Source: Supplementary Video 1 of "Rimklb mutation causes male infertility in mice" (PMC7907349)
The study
Rimklb is the mammalian relative of the bacterial enzyme RimK, which adds glutamic acid to ribosomal protein S6. The authors used CRISPR/Cas9 to make mice with a three-base deletion in Rimklb (Ala 29 lost, Leu 30 changed to Val; called Rimklb A29del, L30V) and examined the males' reproduction, testes and sperm.

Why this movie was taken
It is part of the basic description of sperm from the mutant males, alongside wild-type males. It shows spermatozoa in two grey-scale fields side by side, labelled (1) and (2), with no fluorescent marker or colour code described. The file's caption does not say which panel is which; (1) wild type and (2) mutant is the likely order, but this is not confirmed. Elsewhere in the paper sperm are taken from the cauda epididymidis of adult males; the medium and preparation for this movie are not stated. No clock, frame interval or scale bar is given.

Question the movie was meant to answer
How do the spermatozoa in each panel move, if at all, and do the two panels differ?

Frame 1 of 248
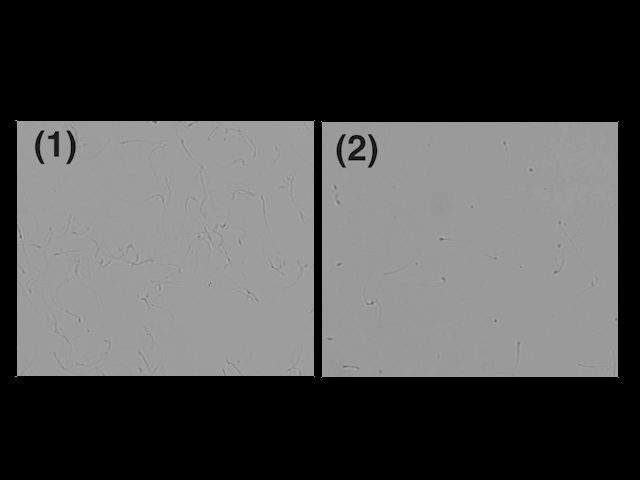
These are mouse spermatozoa, each a cell reduced to a condensed nucleus in a hook-shaped head, a midpiece wrapped in mitochondria, and a long flagellum. In mouse sperm generally, dynein motors burn ATP to slide the axoneme's microtubule doublets, and regulated sliding bends the tail in waves that push the cell forward. Building that tail and shaping the head happen in the testis during spermiogenesis, and the capacity to swim is gained in the epididymis. The movie therefore tests whether altering Rimklb leaves sperm that can beat and progress; a failure could arise at any of these stages.

With only refractile contrast, the first field holds many sperm, their long tails caught at varied curvatures, some arched near the head and several gathered with heads close together. Those bends fit beating flagella, but one frame cannot separate a wave from a fixed bend. The second field holds far fewer sperm, mostly isolated, with heads that look compact and rounded, some tails fairly straight and others curled back toward the head. Small round bodies without visible tails lie among them, possibly detached heads, residual cytoplasm or immature germ cells. The sparseness could reflect low sperm output, but also dilution or choice of field. If the panels follow the likely order, the second is the mutant.

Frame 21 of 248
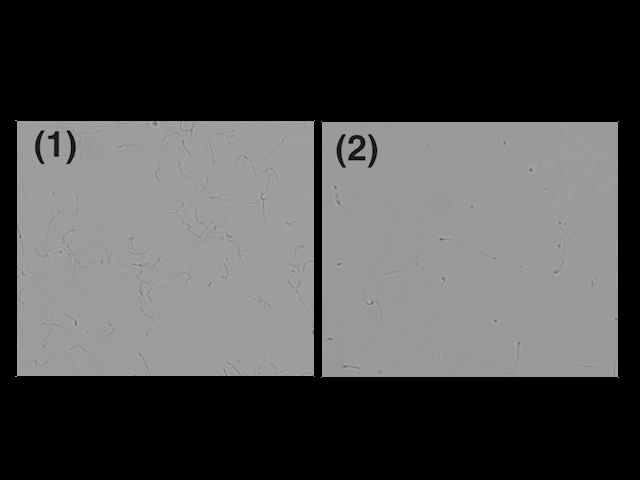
Sperm in the first field are beating, which means their axonemes are powered and their dyneins are switching between opposing sides. Within a few frames most flagella reverse or reshape their bends. Several cells also change position, and the group with heads close together rearranges and loosens as its members pull in different directions. This settles the earlier doubt: most of those arcs are travelling or alternating bends. A few cells are exceptions, including one with a long, nearly straight tail that holds its place while neighbours sweep past, so not every sperm here is motile.

The second field is a single held picture, so it says nothing yet about whether its sperm can swim. Nothing in it changes: not a tail, and not even the small round bodies, which in fluid would jostle or drift. Its straight and curled tails are therefore one snapshot, in which a beating flagellum and an inactive one can look the same.

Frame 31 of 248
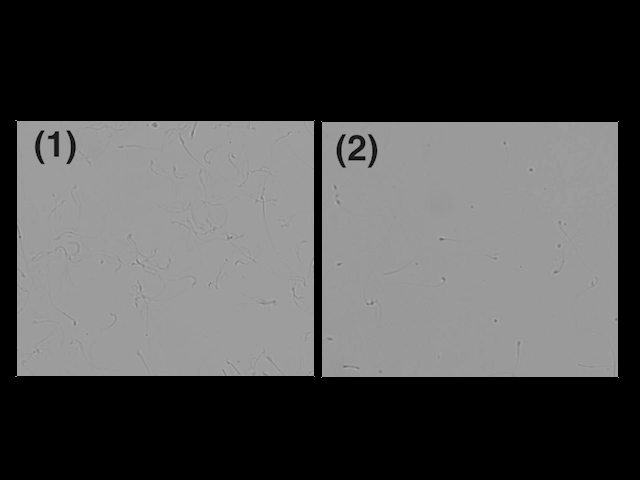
Sperm in the first field keep beating, and the interval now separates bending from travel. In several cells the midpiece end arches, straightens and arches again, or bends to the opposite side. That fits dynein activity alternating between sides of the axoneme, although beat frequency cannot be read without a frame interval. One cell with an arched anterior end edges forward as it beats. Others swing about nearly the same spot, so vigorous bending here does not always yield progress.

The clusters persist: the cells in them splay and re-cross around roughly fixed points, so the earlier loosening was only partial. Heads are probably sticking to glass or to one another. Bending cells around the head of the straight, stationary sperm suggest similar contact.

The second field is still the same held picture, without drift even of its round bodies, so it gives no reading of motility or attachment.

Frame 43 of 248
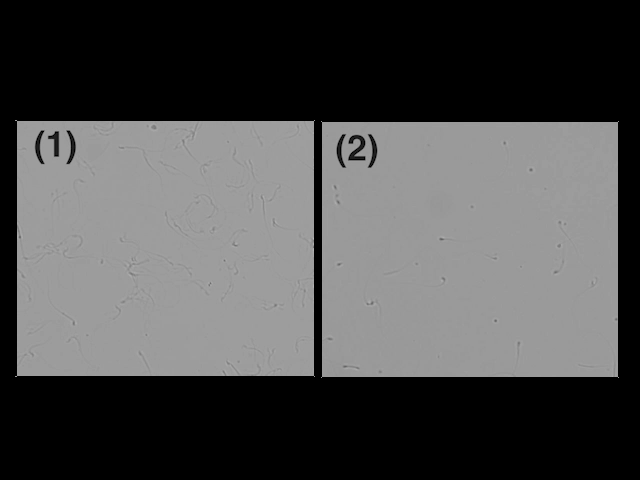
Some sperm in the first field now turn beating into travel. Two cells beside the star-shaped cluster move away from it side by side, head first, bending one way and then the other as they go, with tails trailing back toward it. Over little more than one full beat each gains roughly a third of its dark anterior segment, a small fraction of a sperm length. The cluster is therefore not a trap for every cell near it, although most of its members still flail around the same centre.

Higher up, several sperm keep bending around a loop of curved tails, which opens into a ring, collapses and reopens without travelling. Contact between cells, or with the glass, probably absorbs their thrust. The straight sperm still holds its place, with fewer bending neighbours crossing its head, so its stillness does not depend on that crowding.

The second field is still a held picture, so it cannot yet be compared with these beating cells.

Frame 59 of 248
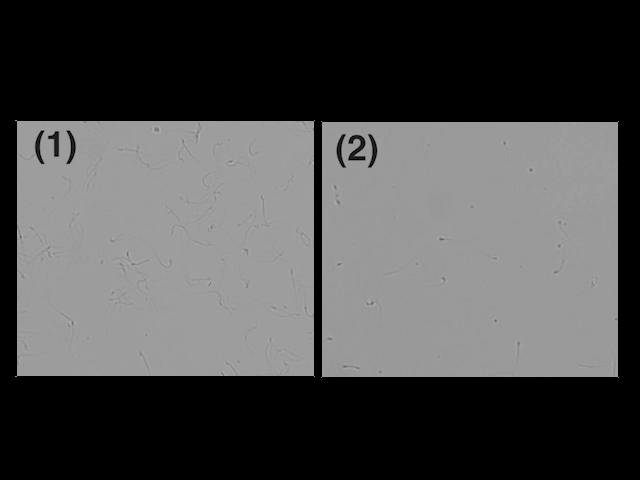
Sperm in the first field keep beating strongly, and some convert each beat into a small, regular advance. Both cells that left the star-shaped cluster continue away from it: one returns to the same U-shaped pose about every ten frames, each time with its head farther on by roughly a third of its dark anterior segment, and its partner gains at a similar rate. Their heads swing back and forth within each beat, so progress shows only when the same phase of the beat is compared.

The cluster has a still core: one short, dark anterior end keeps its direction while flagella below it sweep past. Those neighbours briefly stack with similar hooked bends, then disperse. In other sperm suspensions, nearby flagella can synchronise through the fluid, but chance alignment is equally possible here. Above, the tail loop gives way to a looser crossing point as its members keep flexing.

At least two more sperm, one with a long, gently curved tail, hold position and shape like the straight one, so some immotility exists in this field. The second field is still a held picture.

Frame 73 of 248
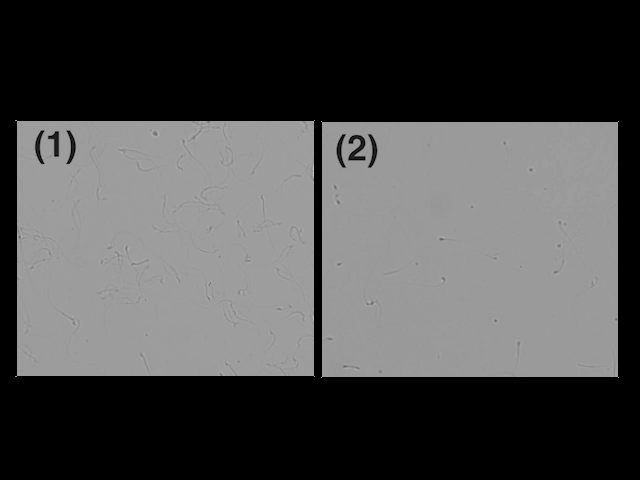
Flagellar beating in the first field still produces slow, steady forward travel. Two sperm beside the star-shaped cluster, the same pair as before, keep moving head first, each gaining roughly a quarter of a sperm length while its anterior end hooks, straightens and reverses. Beat after beat yields a similar gain, so neither glass nor tangled tails is visibly holding these cells.

At the cluster's centre two dark anterior segments form a V, but they behave differently. The lower, crosswise one stays exactly in place while nearby flagella sweep past, so it is probably stuck or inactive. The upper one keeps its shape yet slides slowly away, head first, by about a fifth of its length. Above them, two neighbouring sperm hook together, then straighten together, as their heads edge apart. Hydrodynamic coupling could do this, but so few bends cannot exclude coincidence.

The second field remains a held picture and gives no information on motility.

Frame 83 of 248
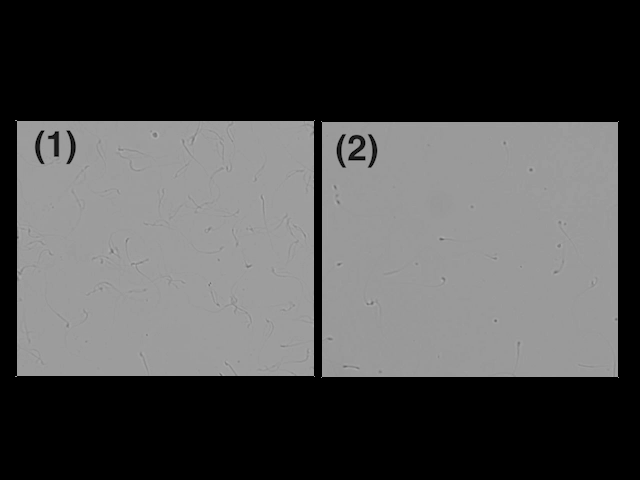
The flagella in the first field are completing recognisable beat cycles. Above the star-shaped cluster, one sperm hooks its nearly straight anterior end tightly, opens the bend, then straightens again with its head about a third of its dark anterior segment farther on. This fits sliding that builds up and then releases along successive parts of the axoneme. Its neighbour hooks only as the first cell is straightening, then extends, with a similar gain. These cells are out of step, so any fluid coupling between nearby flagella is not keeping every pair synchronised.

The two sperm beside the cluster bend across each other's tails and keep gaining about the same distance per beat, so their progress is steady. At the cluster's centre the lower dark segment stays fixed as beating cells sweep around it, supporting attachment or inactivity there. The upper one again slides away from it, nearly straight, by about a quarter of its length.

The second field is unchanged because its picture is still held.

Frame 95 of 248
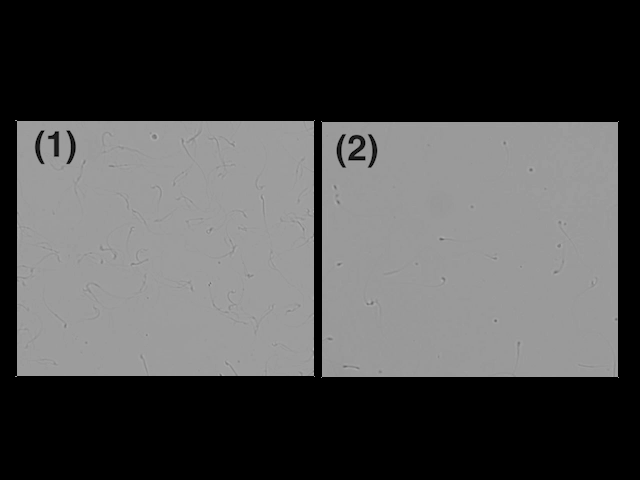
Motile sperm in the first field repeat full beat cycles and inch forward with each one. One cell above the cluster begins with a straight anterior end, curls it into a deep hook, straightens and hooks again, about ten frames from hook to hook. That regular return fits dynein activity switching between sides of the axoneme, and each beat carries the head on by roughly a third of its dark anterior segment. The pair beside the cluster moves forward through similar cycles at a similar rate.

At the cluster's centre the lower dark segment is fixed, while the upper sperm glides slowly head first, its anterior end almost straight until it hooks slightly at the end. Bulk flow is unlikely because its neighbour stays put, so thrust from the fainter distal tail probably moves it. Another sperm emerges across the fixed segment, swings its free anterior end and curls it into a C, its tail still lying beneath the fixed cell.

The straight and gently curved sperm remain still. The second field is still a held picture.

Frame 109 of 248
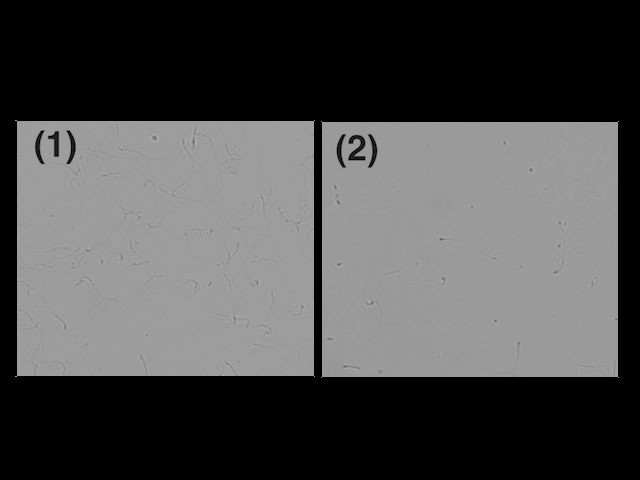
The motile sperm in the first field share a similar beat rhythm but keep their own phases. One hooks its anterior end, straightens it and hooks it to the same side again in about twelve frames, its head advancing by about a third of its dark anterior segment. A neighbour does the reverse over much the same interval, from straight to hooked to straight. Similar periods suggest comparable dynein activity in these axonemes, while the opposed phases argue against fluid coupling setting everyone's rhythm.

The sperm crossing the cluster's fixed segment swings from a C, through straight, to the other side and back into a hook. Its hooked end now lies farther beyond the fixed cell, by nearly half its dark anterior segment, so it is swimming past this neighbour and is not held by the head. The pair below again gains about a third of that segment per beat. Farther away, two sperm go from crossed to parallel to splayed, a brief alignment that their ongoing bending undoes.

The still sperm remain still, and the second field is the same held picture.

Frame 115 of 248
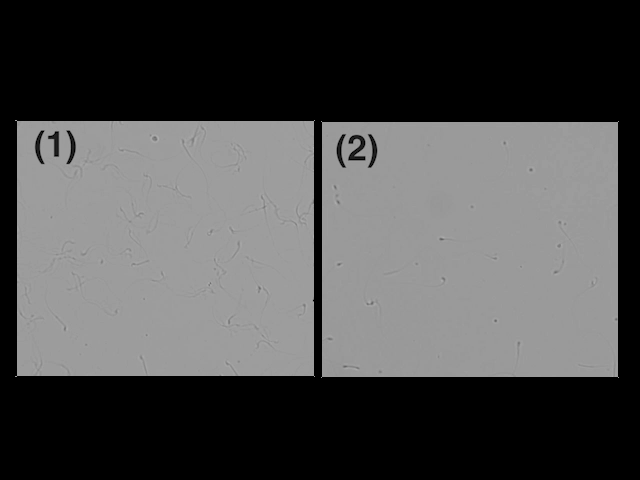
Over about half a beat cycle, motile sperm in the first field swing their heads widely while advancing only a little. One cell above and to the left of the cluster curls from almost straight into a deep hook, then straightens with its anterior end pointing roughly a right angle from where it began. That need not be a turn: a strong bend of the midpiece carries the head this far to each side within every beat, and only a new average heading over several beats would show steering. Another sperm arches, then straightens and reaches across a stationary straight-bodied neighbour. Much of that gain is the bend opening, so it overstates true travel.

Above and to the right of the cluster, two sperm approach until their heads nearly touch. Both heads move, one mainly by hooking its anterior end, which could begin a new contact, though nothing yet shows adhesion. A tightly looped cell nearby keeps its shape, adding to the inactive minority.

The second field is still a held picture.

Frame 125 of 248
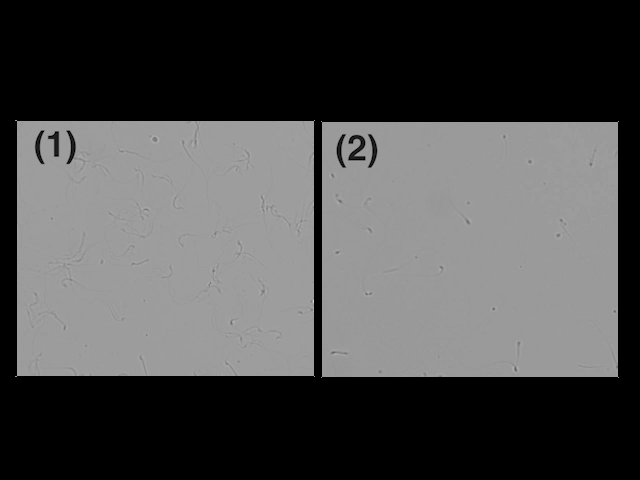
The second field has changed for the first time, but not in a way that shows swimming. In a single step between two frames, several sperm vanish, others appear elsewhere, and no tail is seen bending in between, while the first field runs on without a break. The held picture has been replaced by another moment of the same preparation. The field itself is the same: sperm with straight tails keep exactly their places, as attached cells would. Curled sperm and round bodies without tails are displaced slightly, by similar amounts in a shared direction, which fits passive drift more than flagellar thrust. Those curled cells are therefore probably loose in the fluid and not beating. Cells that appear or vanish could have drifted, sunk or swum, and the jump does not say which moment came first.

In the first field, beating continues: one sperm arches from nearly straight, curls into a hook and reopens across a neighbour, its head gaining little ground.

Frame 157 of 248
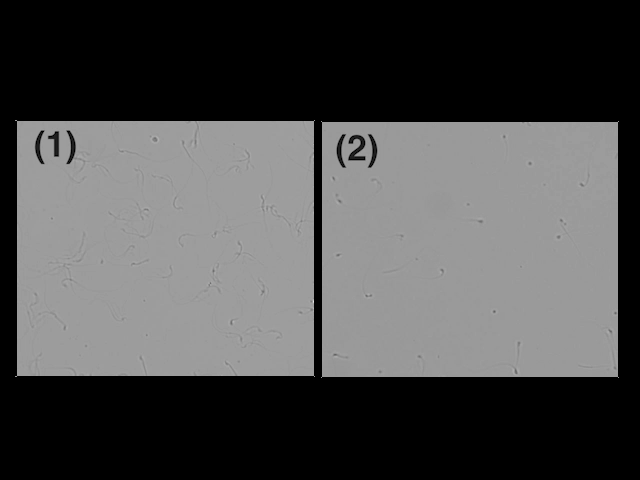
Some sperm in the second field are swimming, so their axonemes are powered and their bends produce thrust. One cell near the upper edge travels head first while its anterior end hooks and extends repeatedly. A central cell advances and swings its head through tens of degrees, and a third crosses open fluid by more than its visible midpiece length. Another, above it, flings its head from side to side through wide hooks as it climbs. Tailless round bodies shift far less, so drift cannot explain this travel. Other sperm do not beat: straight-tailed ones hold place and posture, probably attached, while curled ones keep their shape and slip along with the round bodies at the same slow rate. The population is a mixture of motile and immotile cells.

Every first-field sperm now keeps the same shape; simultaneous arrest is implausible, so that clip is held while the second plays. If the second panel is mutant, altered Rimklb does not abolish swimming in all sperm, though reduced speed or motile fraction remains possible.

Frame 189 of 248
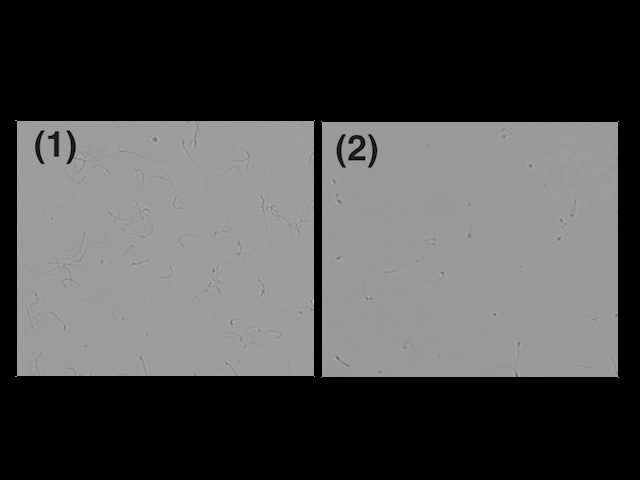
Motile sperm in the second field now show sustained progression, so their axonemes drive repeated bends that yield net thrust. One cell toward the upper edge travels steadily head first by more than its visible midpiece length, its anterior end hooking and reopening as it nears a stationary straight-tailed sperm. Another crosses open fluid by a similar distance while its head swings from side to side, so the beat reverses without cancelling the advance. Doubled anterior ends are probably blended frames, not two-tailed sperm.

The central cell instead turns about a right angle, mostly in the first half of the interval, then holds its new heading with little gain. Asymmetric bending could do this: mouse sperm that do not roll swim in circles [PMC4354980]. A pivot on a held tail is also possible. At least two lower cells advance more modestly, one with its anterior end folded tightly back on itself, and another enters at the top edge.

Straight-tailed sperm stay put and curled ones only drift with the round bodies, so motility is mixed. The first field is still held, and recording rates are unknown, so speeds cannot be firmly compared between panels.

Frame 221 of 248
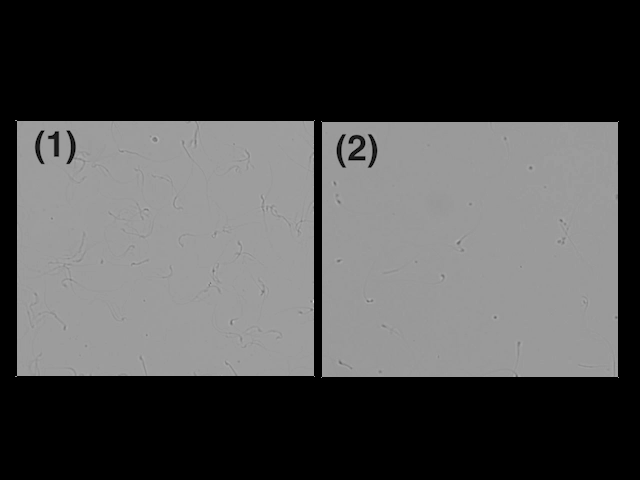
Swimming sperm in the second field keep converting flagellar bends into travel, and now they meet. Near the centre, one sperm advances steadily while its anterior end hooks and straightens at least twice, until its head reaches that of a neighbour. The neighbour moves more slowly with its anterior end nearly straight, turning from one heading to another by tens of degrees, so thrust probably comes from its fainter distal tail. Their heads now overlap, but nothing yet shows adhesion.

The sperm that was nearing the straight-tailed one passes across it to a round body, leaving the stationary cell in place. That cell is therefore probably attached.

A lower sperm swings its head through about a right angle and returns to a hook after roughly fifteen frames, yet gains ground. Repeated reversals with net advance fit dyneins alternating across the axoneme. Straight sperm nearby stay still, while curled ones drift slowly with the round bodies without bending, so the population remains mixed. The first field is still held, leaving no firm basis for comparing speeds.

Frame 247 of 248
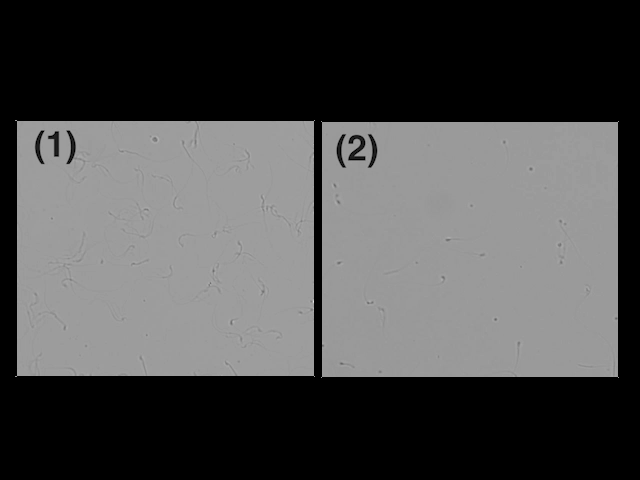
The swimming sperm of the second field separate after contact, so their heads did not bind firmly and their thrust was enough to part them. Of the central pair, one travels away head first by roughly its visible midpiece length, while the other advances less and turns by tens of degrees, leaving them pointing in nearly opposite directions. The sperm that reached a round body likewise passes it and leaves it behind, ruling out stable capture there.

The lower sperm returns to similar poses after about fifteen frames and still gains ground, matching its earlier cycle. This supports regular switching of dynein activity along its axoneme. Another, with its anterior end still folded back on itself, also edges forward, so that shape does not prevent swimming. The straight-tailed sperm stay still and the curled, unbending ones only drift.

The second panel thus ends with progressive and immotile sperm together. If it is the mutant, altered Rimklb permits flagellar assembly and swimming in at least some cells. The two fields show motile sperm at different times, and the first remains held, so a difference in speed or motile fraction stays unresolved.

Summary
Mouse sperm swim when dyneins, powered by ATP, slide the axoneme's microtubule doublets alternately on each side. This general mechanism fits the beating seen here, though the molecules are not visible.

In the first field (frames 1–125), most sperm bend and reverse repeatedly, with roughly 10–12 frames per cycle in cells followed. Some cluster members flail around one point, but the free cells followed advance steadily, by about a third of the dark anterior segment per beat, and one glides with its anterior end almost straight. A few sperm stay rigid. This field is held from frame 125 on.

The second field is a held picture until frame 124, then jumps and plays. Several sperm swim head first, turn, meet and part, with about 15–16 frames per cycle in cells followed. Straight-tailed sperm stay fixed, probably attached, while curled, unbending ones drift with the round bodies. The held picture continues the motion just beyond frame 247, so it comes from the clip's end and does not show paralysis followed by activation.

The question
The movie answers this partly. Both panels contain beating, advancing sperm alongside immotile ones: the first during frames 1–125, the second during frames 125–247. Over equal numbers of frames, free sperm followed in both fields cover similar distances; the second field's seem to travel farther mainly because they can be followed through open fluid. Their beats take more frames, which would mean slower beating if both clips were recorded alike. Visible sperm are also far fewer in the second field.

A difference in speed, beat frequency or motile fraction is not established, because only a few cells could be followed, recording rates and scale are unknown, densities differ, and only one field is shown for each. If panel 2 is mutant, altered Rimklb does not abolish motility, but subtler impairment remains possible.

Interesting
First, the second field has fewer sperm and, relative to them, many round bodies without visible tails. This could mean low output, detached heads or shed germ cells. I am confident of the sparseness here but not its cause. Epididymal counts at fixed dilution, with DNA, acrosome and tail staining, would test it.

Second, sperm heads in the second field look compact, without an obvious hook, and several cells are bent sharply near the head; some of these only drift, but one swims with its anterior end folded back. Faulty head or tail shaping is possible, but orientation, resolution or osmotic swelling could mislead; confidence is low. Blinded high-magnification scoring of testicular and caudal sperm, plus electron microscopy, would help.

Third, beat cycles look longer in the second field while travel per frame is similar, so each beat there may carry a sperm farther. Crowding, loose attachment of the kind known in mouse sperm [PMC4354980], recording rate or genotype could explain this; confidence is low. Matching density, using non-stick chambers and tracking both genotypes at one known frame rate before and after capacitation would separate these.

